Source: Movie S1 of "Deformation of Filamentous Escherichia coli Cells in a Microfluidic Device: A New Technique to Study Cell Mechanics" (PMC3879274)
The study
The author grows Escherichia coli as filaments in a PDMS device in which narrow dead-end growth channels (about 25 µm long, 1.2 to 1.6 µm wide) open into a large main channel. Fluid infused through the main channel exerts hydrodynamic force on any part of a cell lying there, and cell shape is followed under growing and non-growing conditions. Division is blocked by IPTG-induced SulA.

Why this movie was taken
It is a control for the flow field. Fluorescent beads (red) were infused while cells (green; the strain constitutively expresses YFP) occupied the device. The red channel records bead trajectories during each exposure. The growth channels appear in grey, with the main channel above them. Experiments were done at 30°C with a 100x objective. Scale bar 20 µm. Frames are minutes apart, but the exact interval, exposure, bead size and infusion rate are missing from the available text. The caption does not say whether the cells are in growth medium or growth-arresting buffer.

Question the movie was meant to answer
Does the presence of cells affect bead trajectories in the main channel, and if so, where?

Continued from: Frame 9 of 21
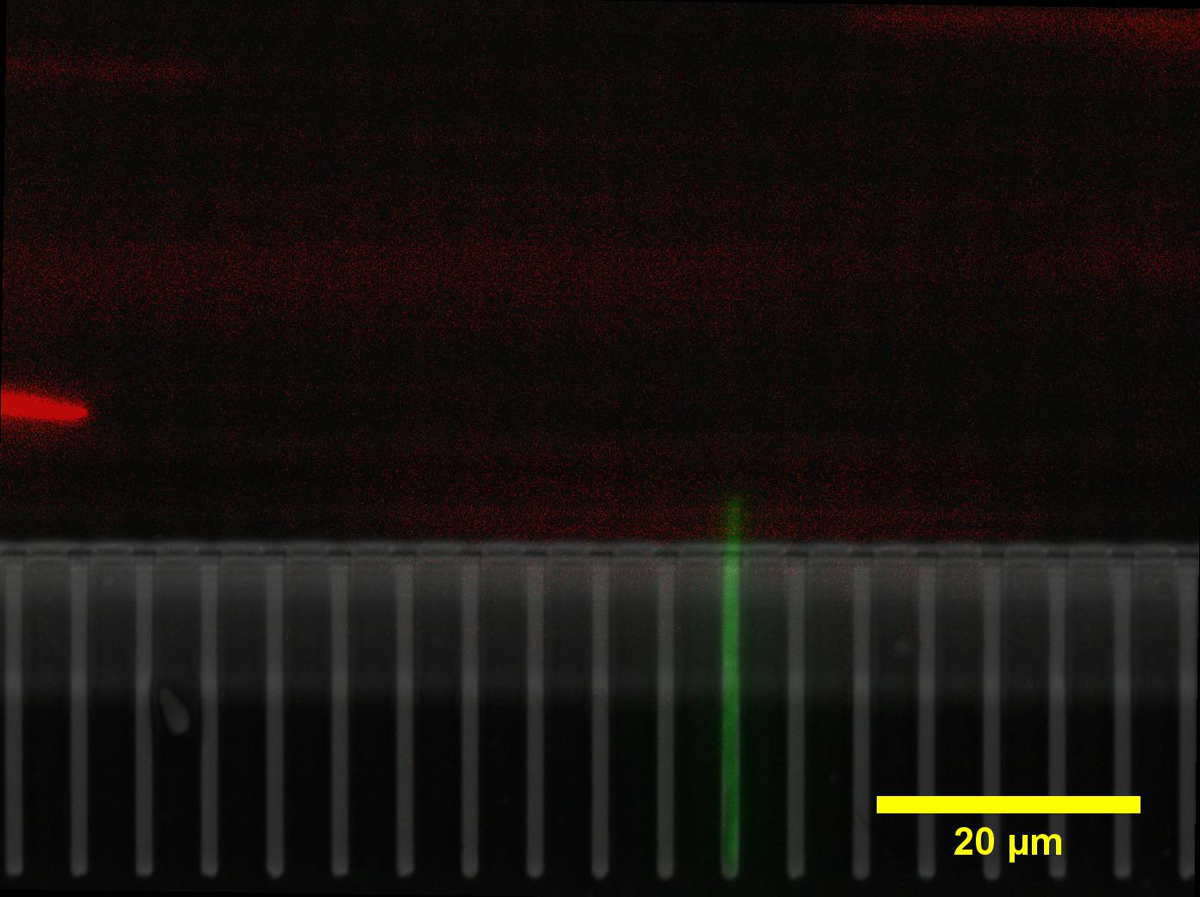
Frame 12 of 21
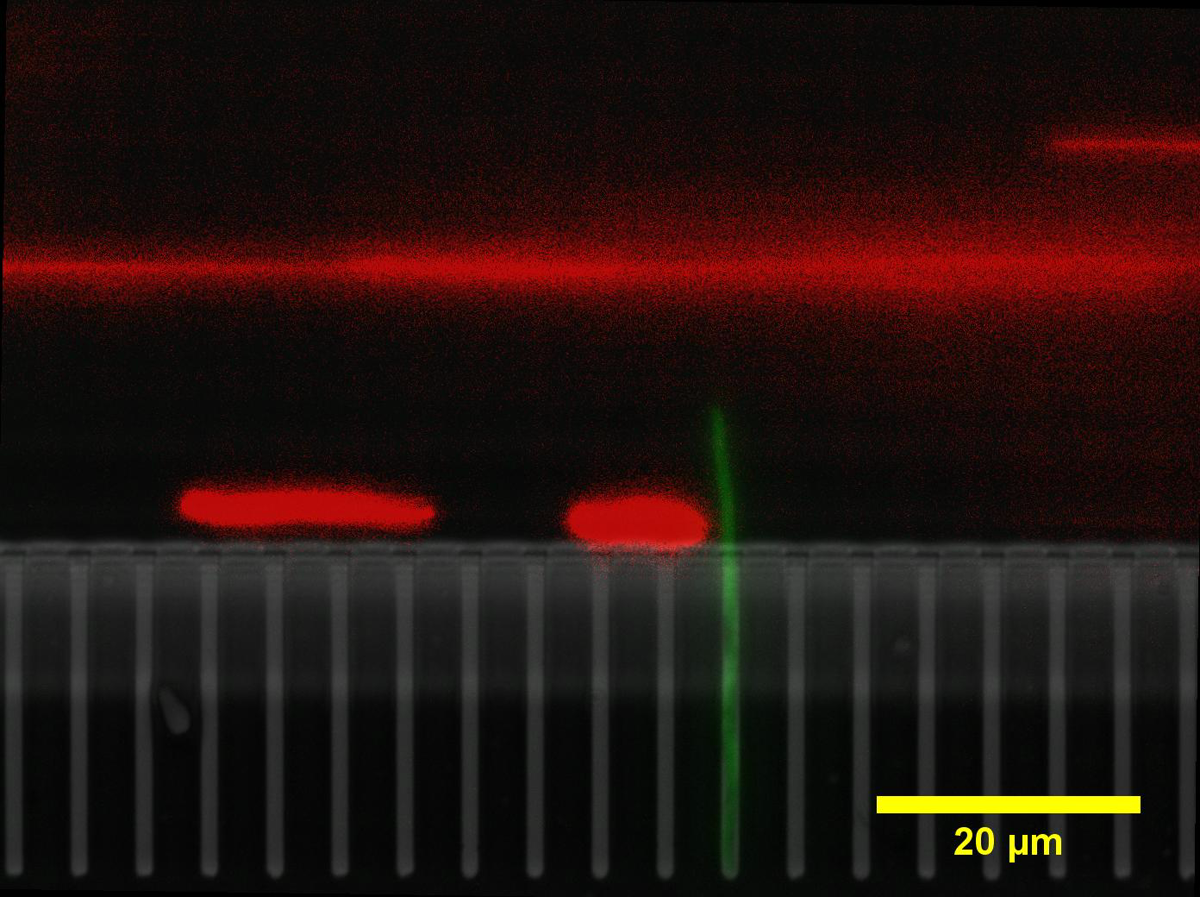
The filament has become a long cantilever and now bends measurably. Growth has pushed its tip from about 3.5 to 10.5 µm beyond the mouth while the inner end stayed at the closed base, taking the labelled length from about 28 to 35 µm. That is 7 to 8% per interval, so drag has not visibly slowed elongation. No complete gap interrupts the YFP, but a shallow dip, about a fifth of the typical signal, has appeared at mid-length, about 18 µm from the inner end and still inside the channel. E. coli normally divides at mid-cell, so this could be a partial constriction that escaped the SulA block; locally uneven cytoplasm is also possible.

As the lever lengthened, the tip's sideways offset from the channel axis grew to about 1 µm. Drag probably drives this bend, resisted by the turgid wall, and the lean would then point downstream; curved growth remains possible.

A bead about 2 µm from the wall left a short track, about 11 µm long, whose near end lies within 1 to 2 µm of the cell on its leaning side. Two similar near-wall tracks appeared well clear of the cell when only a stub protruded, so slow flow near a surface explains it at least as well as a local disturbance. Signal about 21 µm out crosses above the tip without visible deflection, so any effect there is small.

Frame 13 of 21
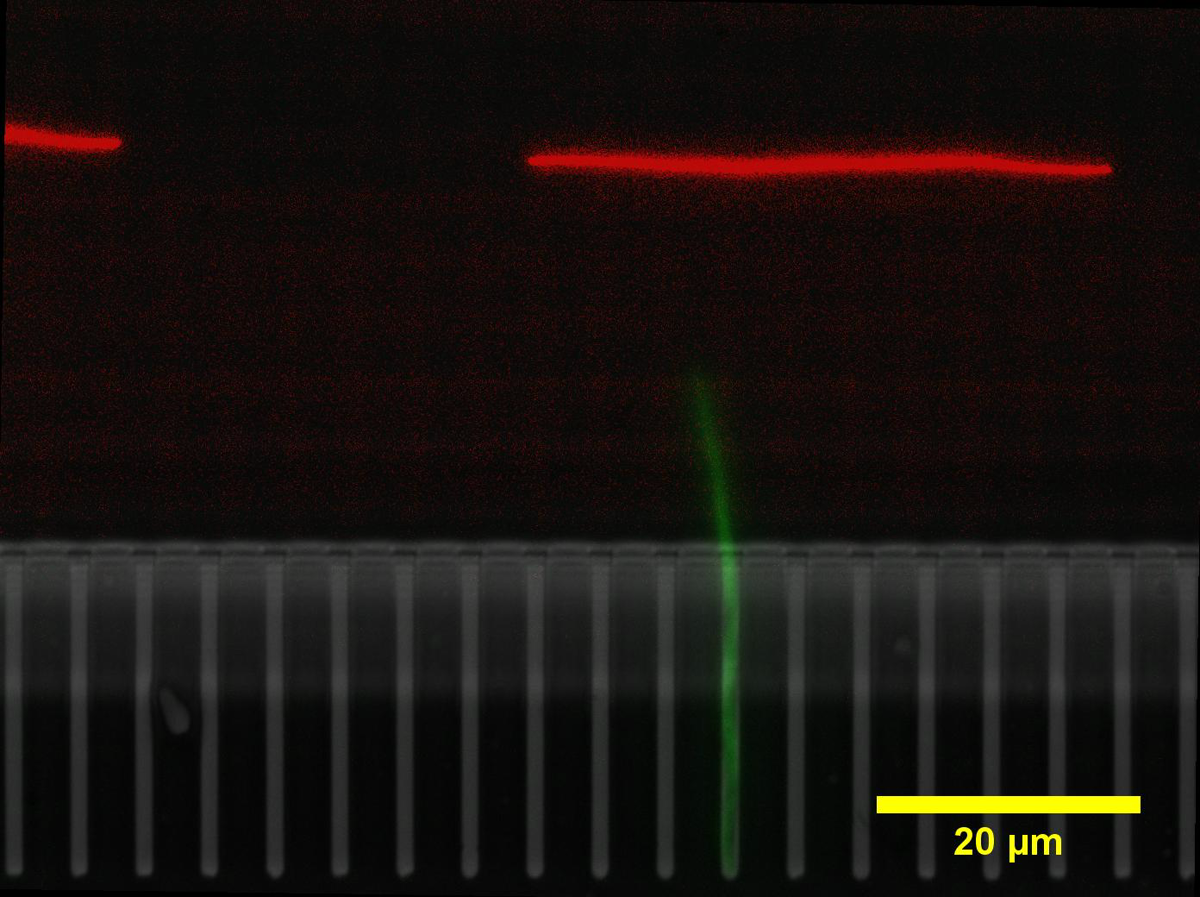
The filament keeps elongating, and its bend is growing much faster than its length. The inner end remains at the closed base while the exposed part has extended from about 10.5 to 13.5 µm, bringing the labelled cell to roughly 38 µm. That is again 7 to 8%, so envelope synthesis continues under load. The shallow YFP dip stays at mid-length, now about 19 µm from the inner end, and has not become a full gap. Because it moves outward with the cell, it belongs to the cell and not to the channel.

The tip's sideways offset has risen from about 1 to 2.5 µm, in the same direction. A modest gain in lever length producing a more than doubled deflection is what drag on a clamped elastic rod predicts, since each added segment raises both load and leverage, and the tip probably reaches faster fluid. This favours drag over curved growth but cannot say whether the bend is elastic or being fixed into new wall.

One bead passed directly above the cell, about 16 µm beyond its tip. Its slight waviness resembles tracks beside empty channels, so the cell does not detectably deflect flow at that distance.

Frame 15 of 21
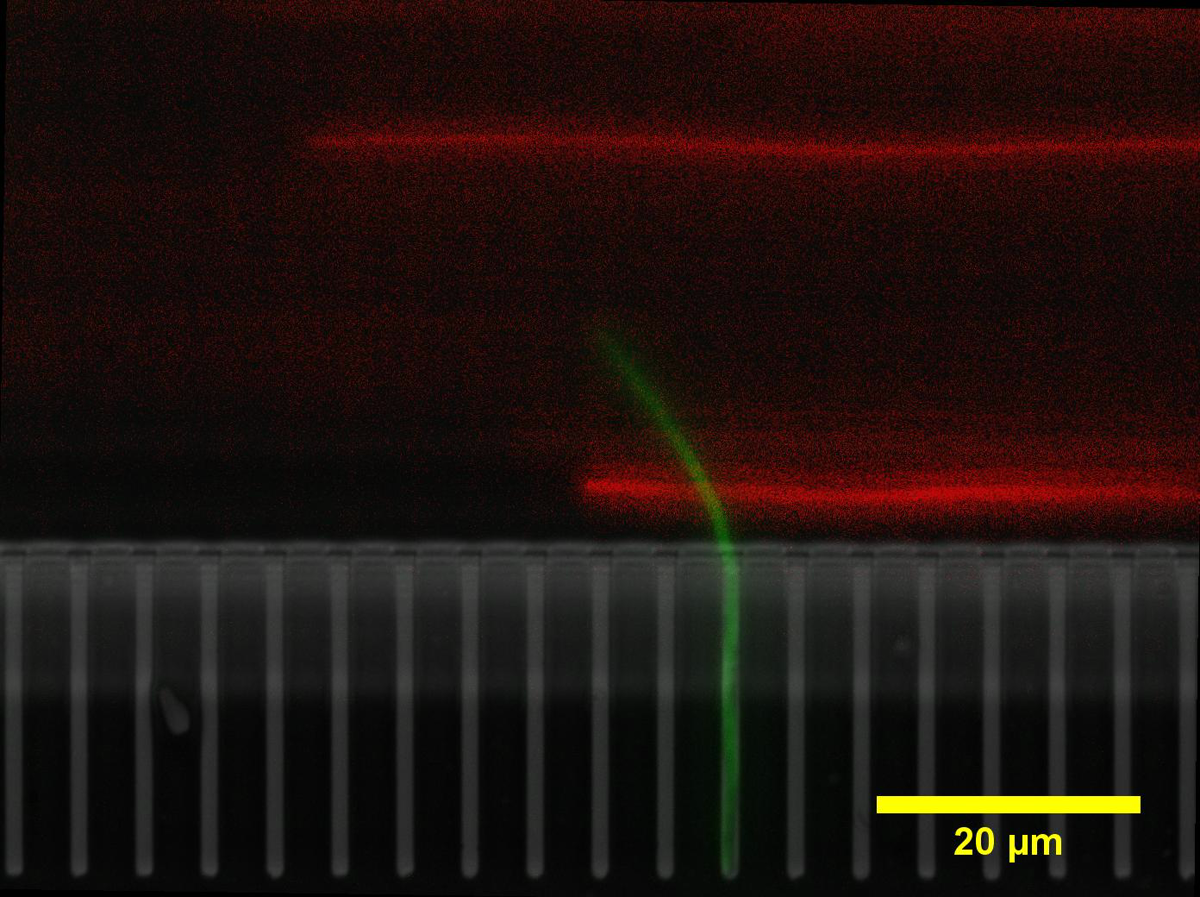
The filament is now bending strongly because each increment of growth gives drag a longer lever. Its inner end still sits at the closed base, while the exposed arc has lengthened from about 13.5 to 19.5 µm and the tip's sideways offset has climbed from about 2.5 to 10 µm over two intervals. That roughly fourfold rise is near the fourth-power length dependence of a uniformly loaded elastic rod, though wall remodelling could add to it. The curve is concentrated in the first several micrometres outside the mouth, where the bending moment on a clamped cell is highest, and the outer part is straighter. Total length, about 44 µm, still rises about 8% per interval. The shallow YFP dip remains at mid-length, about 22 µm from the inner end and 2.5 µm short of the mouth, without splitting the cell.

A bead track about 4 µm from the wall now crosses the cell without a visible kink. Over their shared stretch, its 0.7 µm undulation closely follows that of a track 30 µm out. The undulation is therefore common to the whole field, probably vibration or pulsing flow, and any added effect of the cell is small. The near-wall bead may have passed above or below the filament, so deflection at the cell's own depth remains untested.

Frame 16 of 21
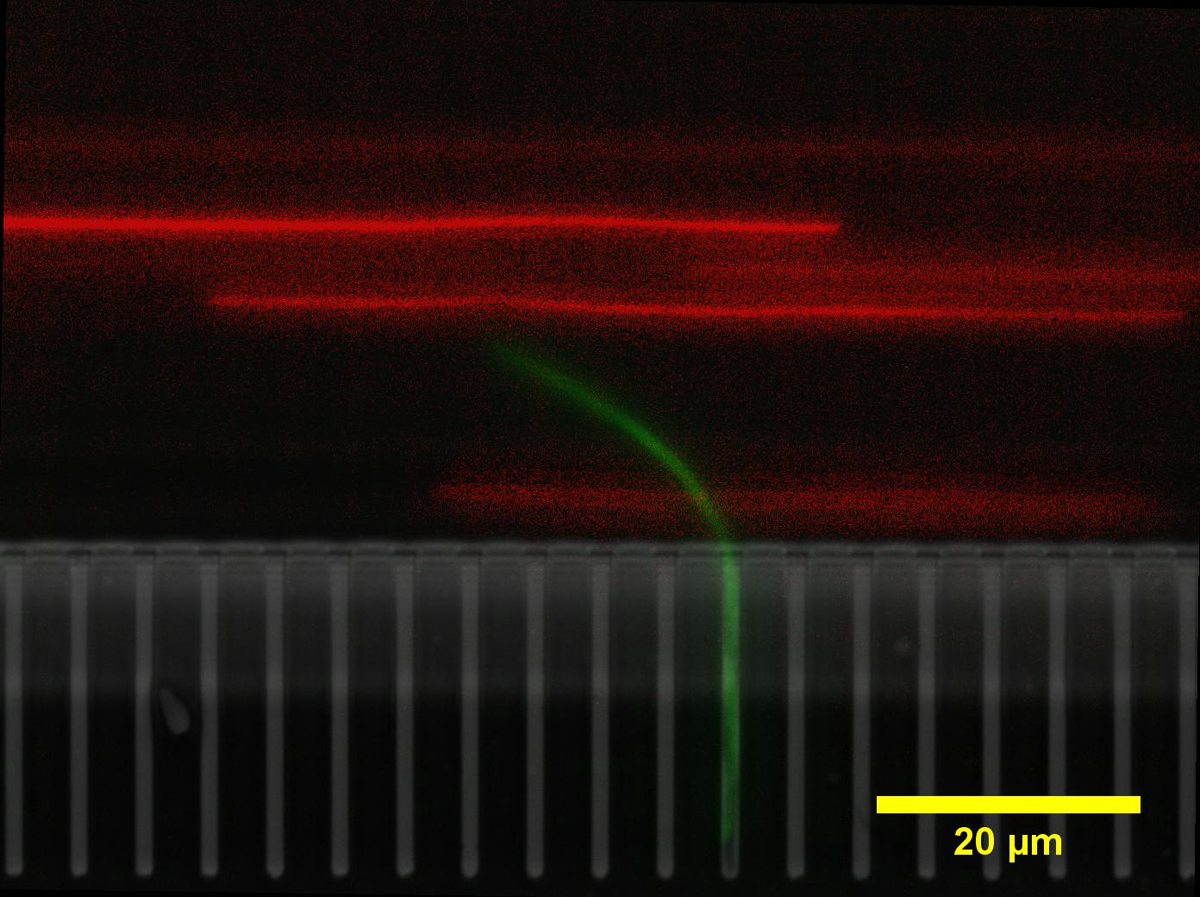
The filament is still bending downstream, and it is now also sliding out of its anchor. For the first time its inner end has left the closed base, by about 2.5 µm, so the roughly 5 µm gain in exposed length (to nearly 25 µm) combines pull-out with growth. Total length is about 46 to 47 µm, a gain of roughly 5%. The mid-length YFP dip has reached the mouth, where bending is strong, yet the two halves stay joined. As the exposed part turns along the flow, drag probably pulls more along the cell's axis and overcomes wall friction.

Sideways offset has risen from about 10 to 18 µm while the tip has moved slightly wallward. The bend is too large for the simple fourth-power rule; alignment with the flow limits further deflection.

A sharp bead track passes about 3 µm beyond the tip and bows away from the wall by about 0.6 µm, highest level with the tip. A bead farther out bows by about 0.5 µm in the same exposure, at a different place, so the cell could contribute but is not needed to explain it. A defocused near-wall track crosses the cell without a visible kink. Its length, about 54 µm against 74 µm for the sharp one, suggests slower flow near the wall, so any detectable cell effect must be very local.

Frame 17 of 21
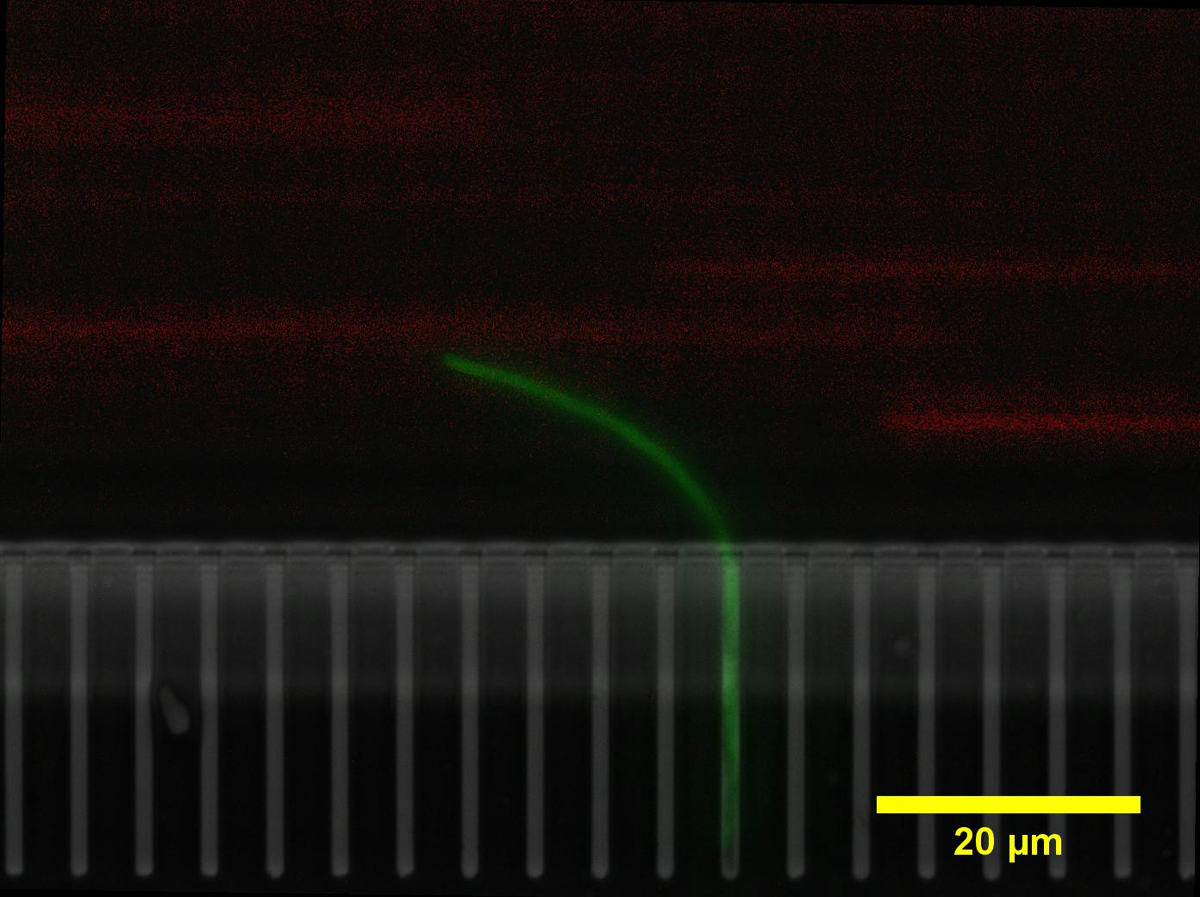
The filament is streamlining: as it grows, its outer part turns further along the flow. The tip's sideways offset rose from about 18 to 22 µm while the tip moved about 1 µm wallward, and the outermost segment now lies about 18° from the flow direction, against roughly 32° before. A thin filament resists flow less along its axis than across it (PMC6274349), so additional length adds less bending than before. Curvature remains strongest in the first several micrometres beyond the mouth. The crisper tip YFP suggests it is better focused or wavering less.

Exposed length rose from about 24.5 to 27 µm and total length to about 50 µm, roughly 7%. The mid-length YFP dip, 25 µm from the inner end, has just cleared the mouth and is still only partial. The inner end has not withdrawn further; it lies about 2 µm from the base, leaving an empty pocket there, so the earlier pull-out was real but limited. Its small advance toward the base fits growth of the gripped part.

A faint, defocused bead track passes about 2 µm beyond the tip without an obvious kink, a weak test. Another near 9 µm from the wall ends well upstream.

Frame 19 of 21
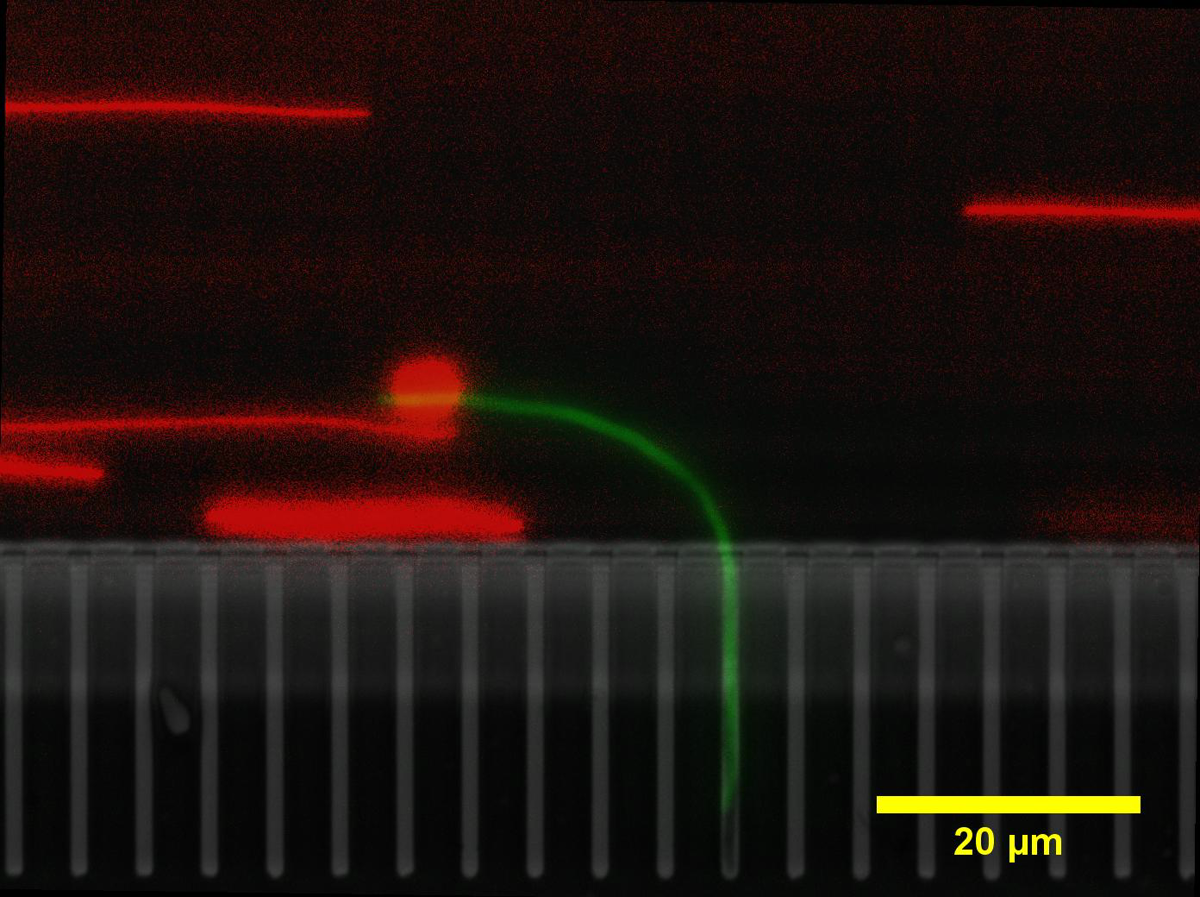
The filament is sliding outward again and lying more fully along the flow. Its inner end jumped to about 5.5 µm from the closed base in the intervening frame and is now about 5 µm away, so the anchor is probably slipping as axial drag overcomes wall friction. Exposed length rose from about 27 to 31 µm. Total labelled length dipped from about 50 to 48 µm in the intervening frame, then recovered to 51 to 52 µm.

During that dip the YFP broke into brighter and darker stretches. The darkest lay at mid-length, as deep as the boundary between the inner and outer material at the start, then became shallow again. This strengthens the case for a partial septum there, but the halves still move as one filament. A tilted or steadier pose during the exposure could explain both the short label and the sharp contrast; brief water loss from the cytoplasm is also possible.

The tip's offset grew from about 22 to 27 µm. The tip dipped from about 15 to 9 µm from the wall, then rose to 12 µm, suggesting partly elastic bending under fluctuating drag, although tilt in depth could contribute.

A saturated, round bead signal covers the tip. A thin track begins directly beneath it on the wallward side, runs downstream and has no upstream counterpart. One bead therefore probably paused at the tip, then slipped off within the exposure, although a second bead could have started there by chance. This is contact with the cell more than deflection by it. The track's 1 µm shift is only slightly above the usual waviness.

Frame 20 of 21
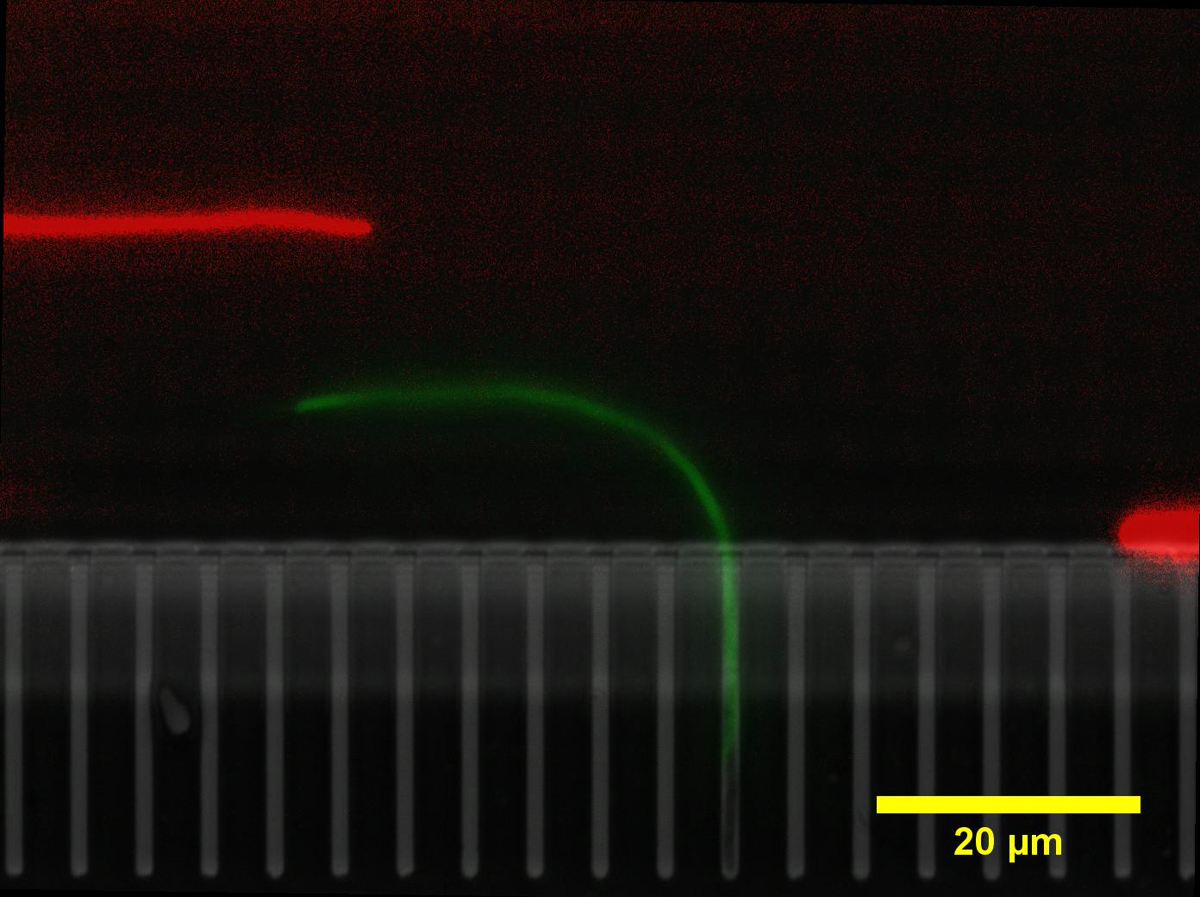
The filament is slipping further from its anchor while it keeps growing, and drag is laying the freed length along the flow. Its inner end has retreated from about 5 to 9 µm from the closed base. Only about 16 µm remains gripped, so wall friction has less contact to resist the axial pull, and full release becomes more likely. Exposed length rose from about 31 to 38 µm, roughly half from pull-out and half from growth. Total length is near 54 µm, about 6 to 7% more, so the earlier apparent slowing did not last. The partial YFP dip remains at mid-length, now about 8.5 µm from the wall in the bent part, and the halves are still joined.

The outer part now dips slightly wallward past parallel, which steady parallel drag alone would not explain; set-in wall curvature, a fluctuating shape or tilt in depth are possible.

The bead at the tip is gone, so it was not held there permanently. Another bead passes about 14 µm beyond the tip, with waviness like that beside empty channels, so any cell effect there is undetectable.

